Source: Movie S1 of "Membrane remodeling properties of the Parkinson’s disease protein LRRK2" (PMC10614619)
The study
The authors use cell-free systems, with purified human LRRK2 (a large protein with GTPase and kinase domains, made in Expi293F cells) and artificial lipid membranes, to test whether and how the protein interacts with membranes.

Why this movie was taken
It follows liposomes and LRRK2 together over time. There are no cells. Two panels show the same field by spinning disk confocal: left, magenta, the liposome lipid (brain phosphatidylserine with 0.5% rhodamine-PE); right, green, full-length wild-type LRRK2 tagged with GFP. The standard mix is 300 nM protein and 20 µM lipid on a glass-bottom dish. The related still images were made with GMPPNP, a GTP analogue that cannot be hydrolysed; the movie caption does not name the nucleotide, so its presence here is likely but not certain. One frame every 20 s; the printed clock (min:s) runs from 06:00 to 26:00. Scale bar 10 µm.

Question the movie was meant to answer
Does the shape of the liposome membrane change over time in the presence of LRRK2, and where is LRRK2 relative to the membrane?

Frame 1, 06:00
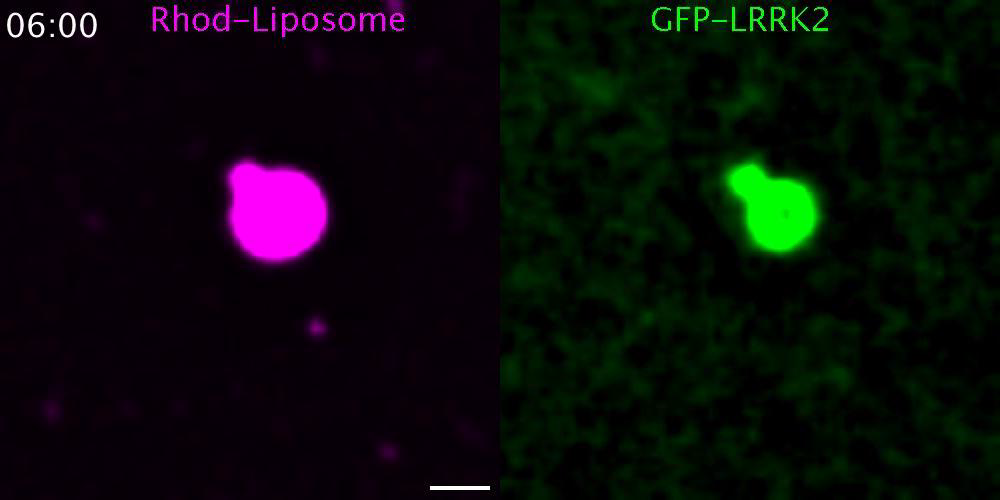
LRRK2 is already concentrated on a lipid body here, so binding largely came before this first frame, six minutes on the clock. The system has only two main parts: purified GFP-LRRK2 and membrane rich in phosphatidylserine, an anionic lipid. In cells, LRRK2 is mostly cytosolic and is recruited to membranes, partly by Rab GTPases, where its kinase phosphorylates Rabs. No Rabs or other cell proteins were added here, so any recruitment must come from LRRK2 meeting lipid directly, probably helped by negative charge. If GMPPNP is present, it should hold the GTPase domain in a GTP-like state. The experiment asks whether bound LRRK2 then reshapes the membrane.

The membrane is still compact: a rounded body about 16 µm across with one blunt side lobe and no resolved tubules. LRRK2 fills much of the same outline, including the lobe, far above the faint signal around it. Its footprint is somewhat narrower than the lipid's, but both signals are saturated, so I cannot tell a surface coat from protein among inner layers, or whether this is one vesicle or a lipid cluster. The lobe may be an attached smaller liposome or an early deformation; one frame cannot decide.

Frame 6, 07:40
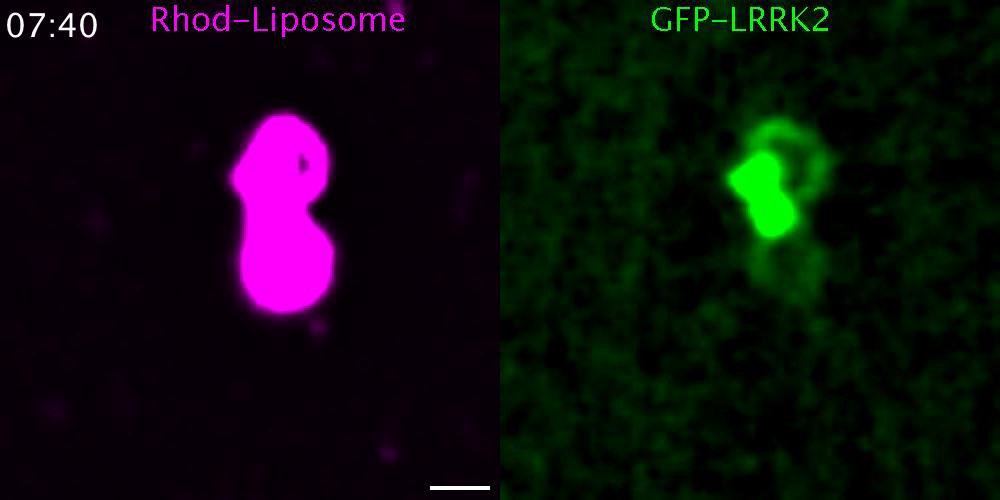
The liposome changes shape abruptly rather than gradually. It stays compact until 07:00, then within 20 s bulges both ways past its original outline, and by 07:40 it is a waisted, two-lobed body about 33 µm long. Its imaged area has roughly doubled, from 231 to 454 µm², with no obvious narrowing of the main lobes, so stretching alone is unlikely. More probably, stored membrane (inner layers or folds) has opened out, or attached vesicles have swung into the optical plane.

LRRK2 thins out as the membrane opens. At 07:00 it fills the round body; by 07:20 its dense area has dropped by about 40%, leaving a dense pool at the side lobe and waist and a clear rim around a dimmer interior in the lower lobe. By 07:40 that rim has faded too, while a second rim outlines the upper lobe around a small gap, perhaps a tubule curled on itself. This fits LRRK2 that was packed in a compact lipid stack being spread over more surface, although some may have left the optical plane. LRRK2 crowding may drive the change, but osmotic rupture or spontaneous unfolding could too.

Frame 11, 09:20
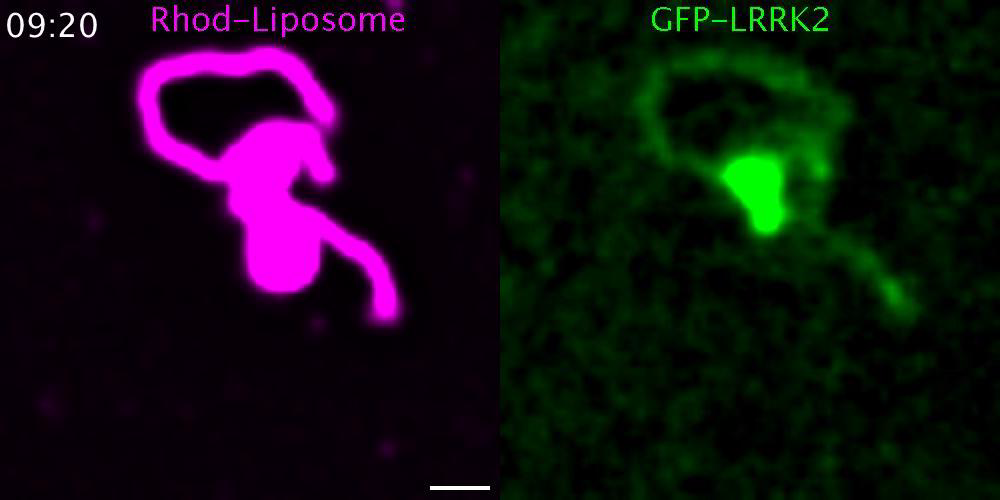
The membrane now throws out long tubules, the first clear tubulation in the movie. One leaves the right side of the lower lobe by 08:00 and lengthens from about 11 to 20 µm by 08:40, then mostly bends. Another first shows as an out-of-focus loop and reaches some 50 µm by 09:20, though part of that gain is probably tube entering the focal plane. The lower lobe narrows meanwhile, from about 16 to 13 µm, so the body probably feeds the tubes. The loop on the upper lobe opens into a free-ended hook by 08:40, so that rim was probably a curled tubule.

LRRK2 runs weakly along these tubules, while its dense pool stays at the waist. The lipid-bright lower lobe is dim for LRRK2, which argues against simple bleed-through. Bound LRRK2 could bend membrane by scaffolding, insertion or crowding, but hydrating lipid stacks can also sprout tubes, and no protein-free control is shown. Saturation hides true tube width.

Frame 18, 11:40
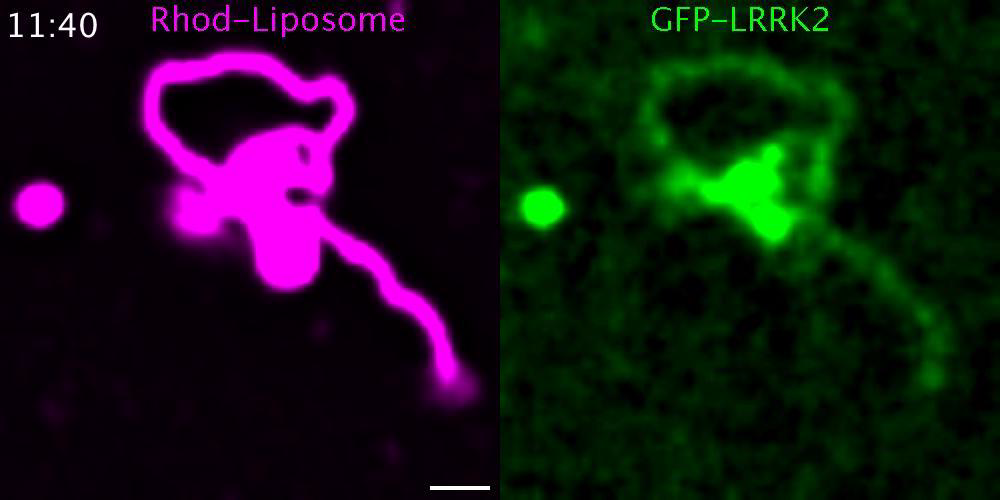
The body keeps feeding membrane into a tubule, but at an uneven pace. The right-hand tubule lengthens from about 21 to 40 µm: it gains roughly 10 µm in the 40 s after 09:40, stalls near 36 µm from 10:40 to 11:20, then starts lengthening again. Part of this unevenness could come from its free end tilting out of focus, as its blurred tip does at 11:40. The lower lobe narrows from about 13 to 11.5 µm, which supports the body as its source. LRRK2 covers the added length weakly, with no lasting tip enrichment, so it probably binds or spreads along as membrane is drawn out.

The upper loop mainly rearranges: its far end buckles, and contact with the right-hand tubule's base at 10:40 comes apart by 11:00, so this looks like touching or overlap rather than fusion. The dense LRRK2 pool grows by about 40% and becomes branched, as another membrane piece beside the waist moves in and out of focus, probably a curled tubule.

A separate liposome, about 8 µm across, enters the field at 11:20, rich in LRRK2 yet still round. Strong LRRK2 accumulation therefore does not tubulate membrane immediately; lipid supply, layering or a delay may also matter.

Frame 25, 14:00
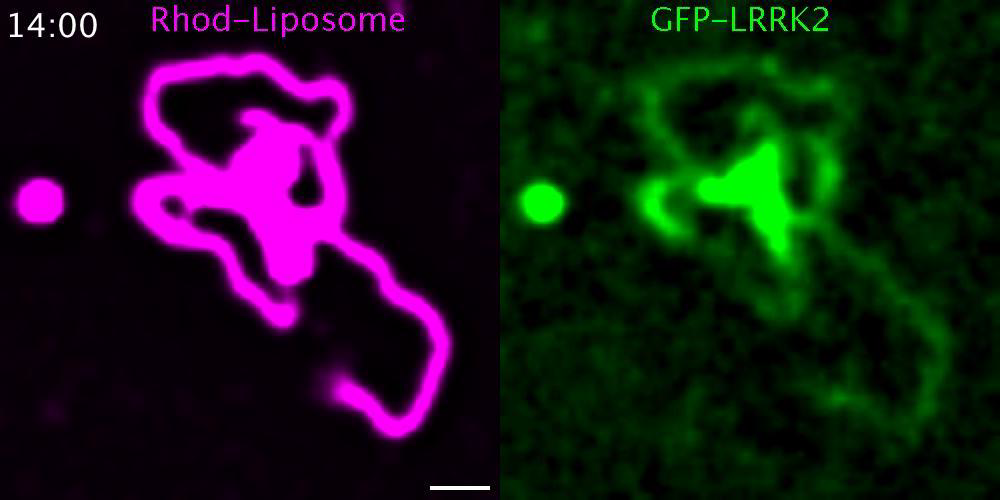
Tubulation now runs at several sites at once, and the body visibly pays for it: the lower lobe narrows from about 11 to 8.5 µm. The right-hand tubule grows from about 40 to 60 µm, most of it by 13:00 at roughly 12 µm per minute, the longest fast run so far; it then barely lengthens until 13:40 while its free end curls back, so it probably needs no outside pull. The piece beside the waist proves to be a true tubule, as suspected. Its strand already reaches down alongside the lower lobe at 13:00, is folded back against the body at 13:20 and 13:40, and swings out past the lobe at 14:00. That is movement of a tube already made, in and out of the optical plane, rather than sudden growth. A short bud also rises from the upper lobe and hooks over.

LRRK2 follows each new process weakly, but is stronger at the left bend, where strands probably overlap. Its dense pool enlarges by about a fifth and now tapers into the shrinking lower lobe, perhaps concentrated as lipid leaves. The separate LRRK2-rich liposome stays round, so binding alone still does not guarantee tubulation.

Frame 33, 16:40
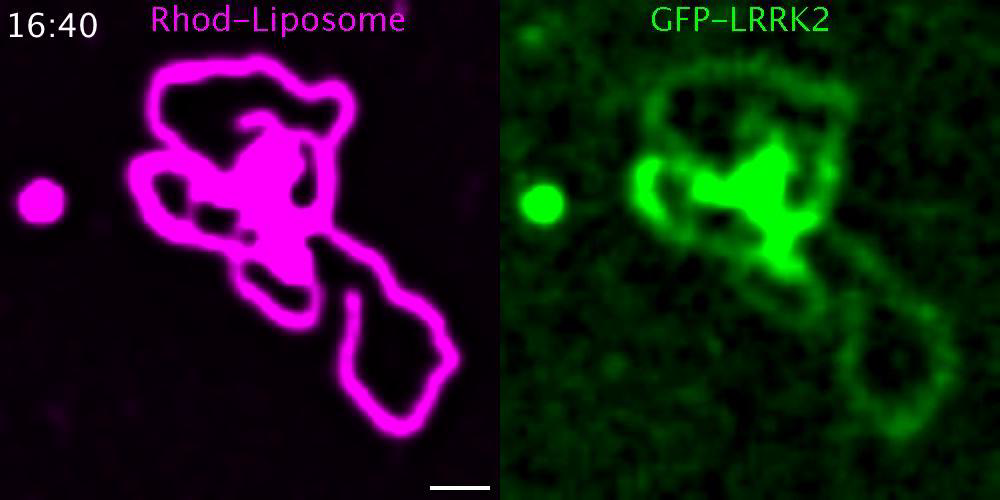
The tubules now fold back more than they grow, so the network becomes more compact. The right-hand tubule's visible length rises from about 60 to 75 µm, but most of the gain comes between 15:00 and 15:40, when its blurred end sharpens and swings back toward the body. Its main bend barely moves and little growth follows. Probably an out-of-focus stretch entered the plane, while feeding from the body slowed.

The left tubule's end curls around the lower lobe by 15:00, and from 15:20 they meet at several places, enclosing small gaps. These contacts last over a minute, unlike the brief one at 10:40. They could be adhesion, perhaps bridged by LRRK2, or overlap; fusion is not shown.

LRRK2 keeps building up as tubule growth slows: its dense area rises by nearly half in this interval, filling more of the tapering lower lobe and the left bend. The separate LRRK2-rich liposome stays round with an unchanged LRRK2 area, so this is not a general brightening of the image. Free protein may be binding newly exposed membrane, or folding may be stacking coated strands. LRRK2 also traces the returned end weakly, so that membrane carries protein too.

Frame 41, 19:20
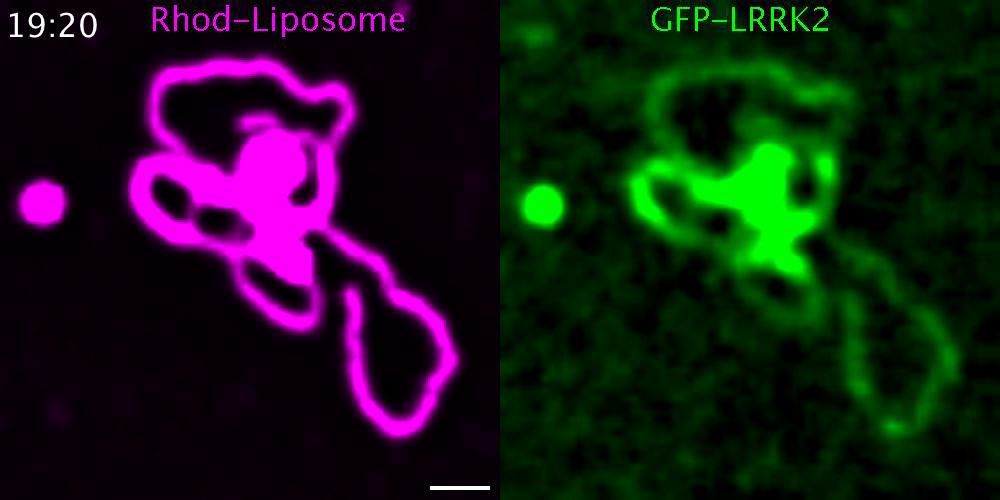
The network has nearly stopped remodelling: the tubules neither lengthen clearly nor retract, so membrane feeding from the body has slowed to little or nothing. The right-hand tubule keeps almost the same bends throughout, while its free end swings. That stillness suggests stiff tubes, from a protein coat or several bilayers, or shafts stuck to the glass; LRRK2's weak signal along them cannot tell these apart.

The free end touches its own shaft at 17:00 and is apart again by 17:40, so this contact did not fuse. Both membranes carry LRRK2, so touching alone does not make them stick. The left tubule's contacts with the body have now lasted about four minutes, which favours adhesion there, though steady overlap remains possible.

By 19:00 the upper lobe looks rounder and its bud's connection fainter, probably from membrane rearranging or shifting focus. LRRK2 still accumulates, but slowly: its dense area gains about a tenth, and its signal along the right-hand shaft rises by roughly a quarter while the lipid signal there does not. Binding therefore probably continues after the tubes have formed. The separate LRRK2-rich liposome is still round.

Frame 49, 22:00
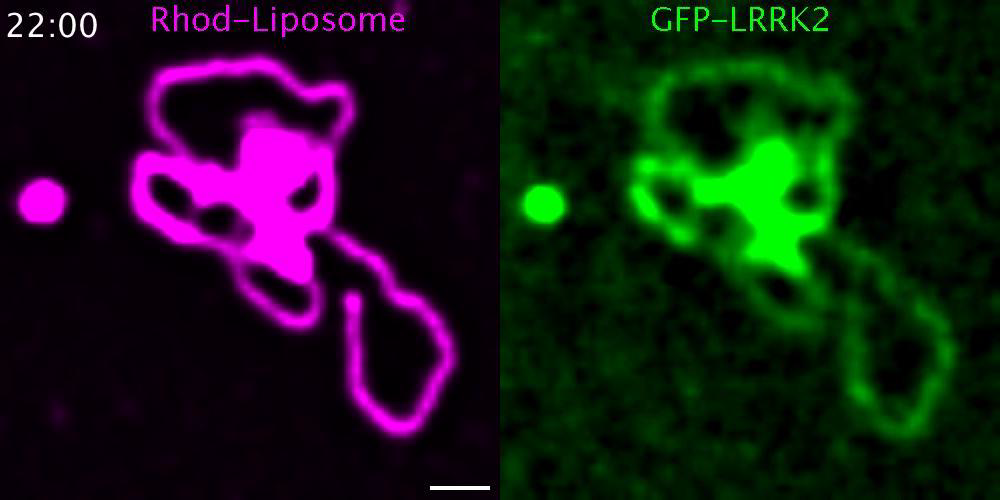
The network has settled into a stable shape: over these 160 s the tubules neither lengthen nor retract, and the lower lobe stops shrinking. Tubes pulled from a tense membrane would normally draw back once the pull ended, so their persistence suggests low tension or stabilised curvature, by LRRK2, several bilayers or adhesion to the glass. Even the right-hand tubule's free end, mobile earlier, now holds its place beside the shaft, ending in a small knob from about 21:00, perhaps a swelling or a tip tilting out of focus.

The main change is local. The short bud on the upper lobe settles against it and, by 21:40, their outlines have merged, giving the lobe a squarer top. This could be reabsorption, adhesion or overlap.

LRRK2 stays weak on the tubules and dense in the body, with no clear net transfer. Binding may be near steady state, or free protein or access limiting, although bleaching could hide a slow gain.

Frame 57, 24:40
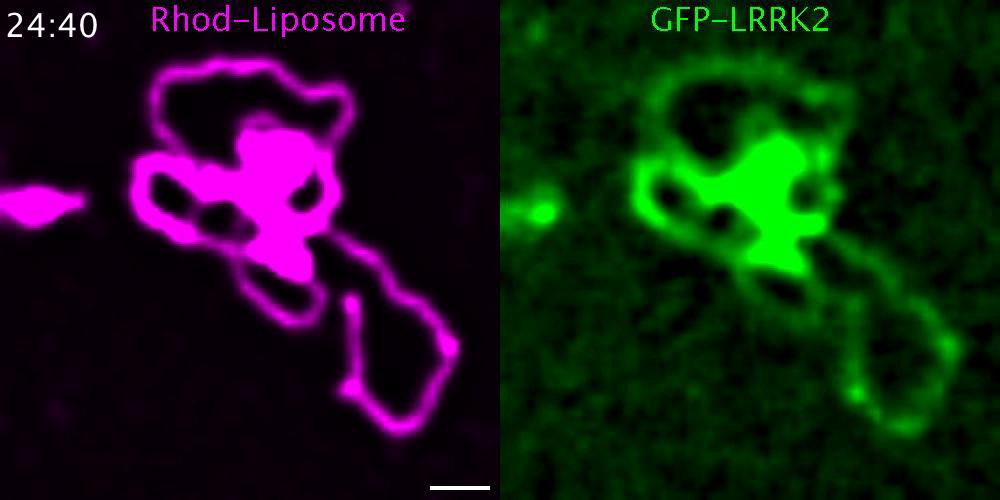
The separate LRRK2-rich liposome finally deforms, about 13 minutes after it entered the field. It is still round at 24:20, but by 24:40 it has become a spindle at least 14 µm long, drawn to a point toward the main body and cut off by the field edge on the other side. Like the main body after 07:00, it changes abruptly after a long compact phase, which supports a delay rather than resistance to reshaping. Stored tension, layered membrane or osmotic rupture could set such a threshold.

Its LRRK2 signal drops sharply to a small spot and a weak smear while its lipid stays bright. LRRK2 has probably spread over newly exposed membrane, escaped from inside or left the focal plane.

The main network holds its shape, but the right-hand tubule gains a swelling at its bend from 23:20 and another on its returning arm by 24:20, which then juts sideways. LRRK2 brightens at both, suggesting locally gathered membrane, perhaps early beading, small folds or side buds.

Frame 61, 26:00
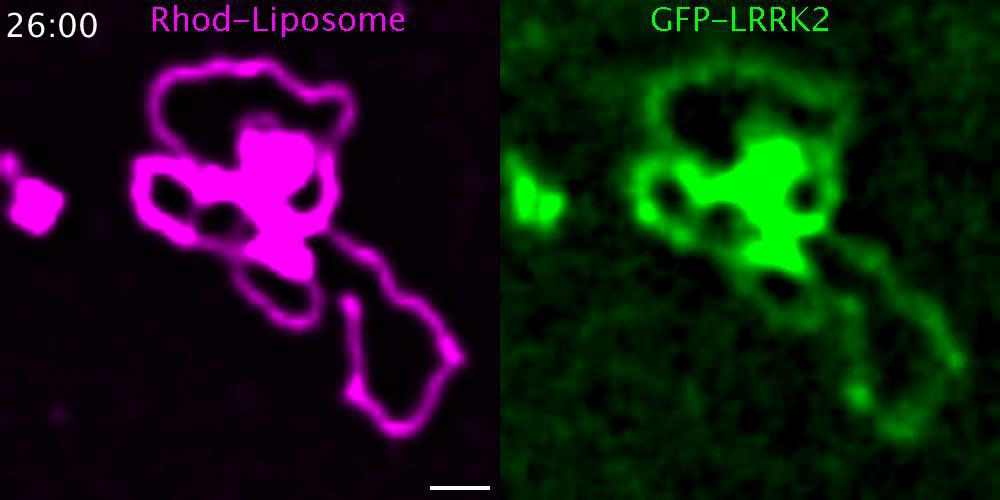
The separate liposome stays opened out rather than recovering. Its point shortens within 20 s, and by 25:20 it is a blunt, angular body about 12 by 10 µm. Its imaged area, about 51 µm² while round, remains near 84 µm² to the end and it never becomes round again. So the spindle shape passed, but the extra exposed membrane lasted, much as when the main body opened after 07:00; no tubule grows from it in view. A tilt or new contact with the glass could also enlarge its outline.

Its LRRK2 returns from a spot to two patches, then a nearly filled core at 25:20, then patches again, while the area lit by LRRK2 keeps growing. This fits protein spreading unevenly over newly exposed membrane and argues against its escape. By 26:00 a small lipid piece appears beside it at the field edge, with LRRK2 reaching toward it: perhaps a new bud, perhaps a neighbour. A bright LRRK2 object without matching lipid also shows at a far corner at 25:20 only, perhaps a passing aggregate.

The main network stays put. The bend swelling sharpens outward, but its LRRK2 fades toward shaft level, so beading has not progressed. The movie thus ends with stable, weakly LRRK2-coated tubules around an LRRK2-dense body: LRRK2 accompanies tubulation here, while causation needs a protein-free control.

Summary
Two components act here: purified GFP-LRRK2 and phosphatidylserine-rich membrane. With no Rabs or other cell proteins added, LRRK2 must associate with lipid directly, probably helped by negative charge. At 06:00 LRRK2 already fills a compact body about 16 µm across. Shortly after 07:00 that body abruptly bulges into two lobes, doubling its imaged area, probably by releasing stored membrane, while its dense LRRK2 area falls by about 40%. Long tubules appear from 08:00 to 09:20. The right-hand one lengthens unevenly, from about 21 µm at 09:20 to 40 µm at 11:40 and 60 µm at 14:00, as the lower lobe narrows, which supports the body as membrane source. Tubules fold back and touch the body by 16:40, and from about 17:00 the network barely remodels. LRRK2 follows the tubules weakly throughout, while its dense pool in the body grows about threefold between 09:20 and 24:40. A separate LRRK2-rich liposome stays round from 11:20 to 24:20, becomes a spindle at 24:40, then blunts but stays angular and enlarged. Tubules persist at 26:00, with small local swellings.

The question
The movie answers the descriptive question clearly. Membrane shape changes: the compact body at 06:00 has long tubules by 09:20, a folded network by 16:40 and nearly the same network at 22:00 and 26:00. LRRK2 lies on the membrane, densely in the body and weakly along the tubules, including the returning arm at 16:40. Whether it coats the outer surface or sits among inner layers is unresolved, because the body is saturated and tubule width is not measurable. The movie only partly supports LRRK2 as the cause: hydrating lipid can sprout tubes too, no protein-free control is shown, and the nucleotide is not stated.

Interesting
1. LRRK2 thins out when the body opens at 07:20, then builds up again: its dense area rises from about 77 µm² at 09:20 to 189 µm² at 16:40 and 240 µm² at 24:40, while the round liposome's LRRK2 area stays constant until 24:20. Opening may expose fresh binding sites, or folding may stack coated membrane. The pattern is fairly certain, the mechanism is not. In other work, 7 nM LRRK2 (R1441G) bound supported bilayers with 29% phosphatidylserine efficiently only when Rab10 was present (PMC9576273), so the far higher protein concentration or more anionic lipid here may matter. Unsaturated imaging with photobleaching recovery, across lipid charge and LRRK2 dose, could separate these.

2. Tubules persist without retracting and keep fixed bends for about nine minutes. An LRRK2 coat, several bilayers or glass adhesion could stabilise them. Persistence is certain, the cause unknown. Electron microscopy, passivated glass, and washing off or digesting LRRK2 would test this.

3. The separate liposome stays compact for 13 minutes despite strong LRRK2 signal, then opens within 20 s and stays about 60% larger in outline, without a lasting tubule. Its LRRK2 becomes patchy, echoing the main body's opening. Tubulation may need a triggering step or spare membrane, not just bound protein. I hold this loosely: it is one liposome at the field edge, and tumbling or focus could contribute. Unilamellar vesicles at controlled tension, across LRRK2 doses, would test it.

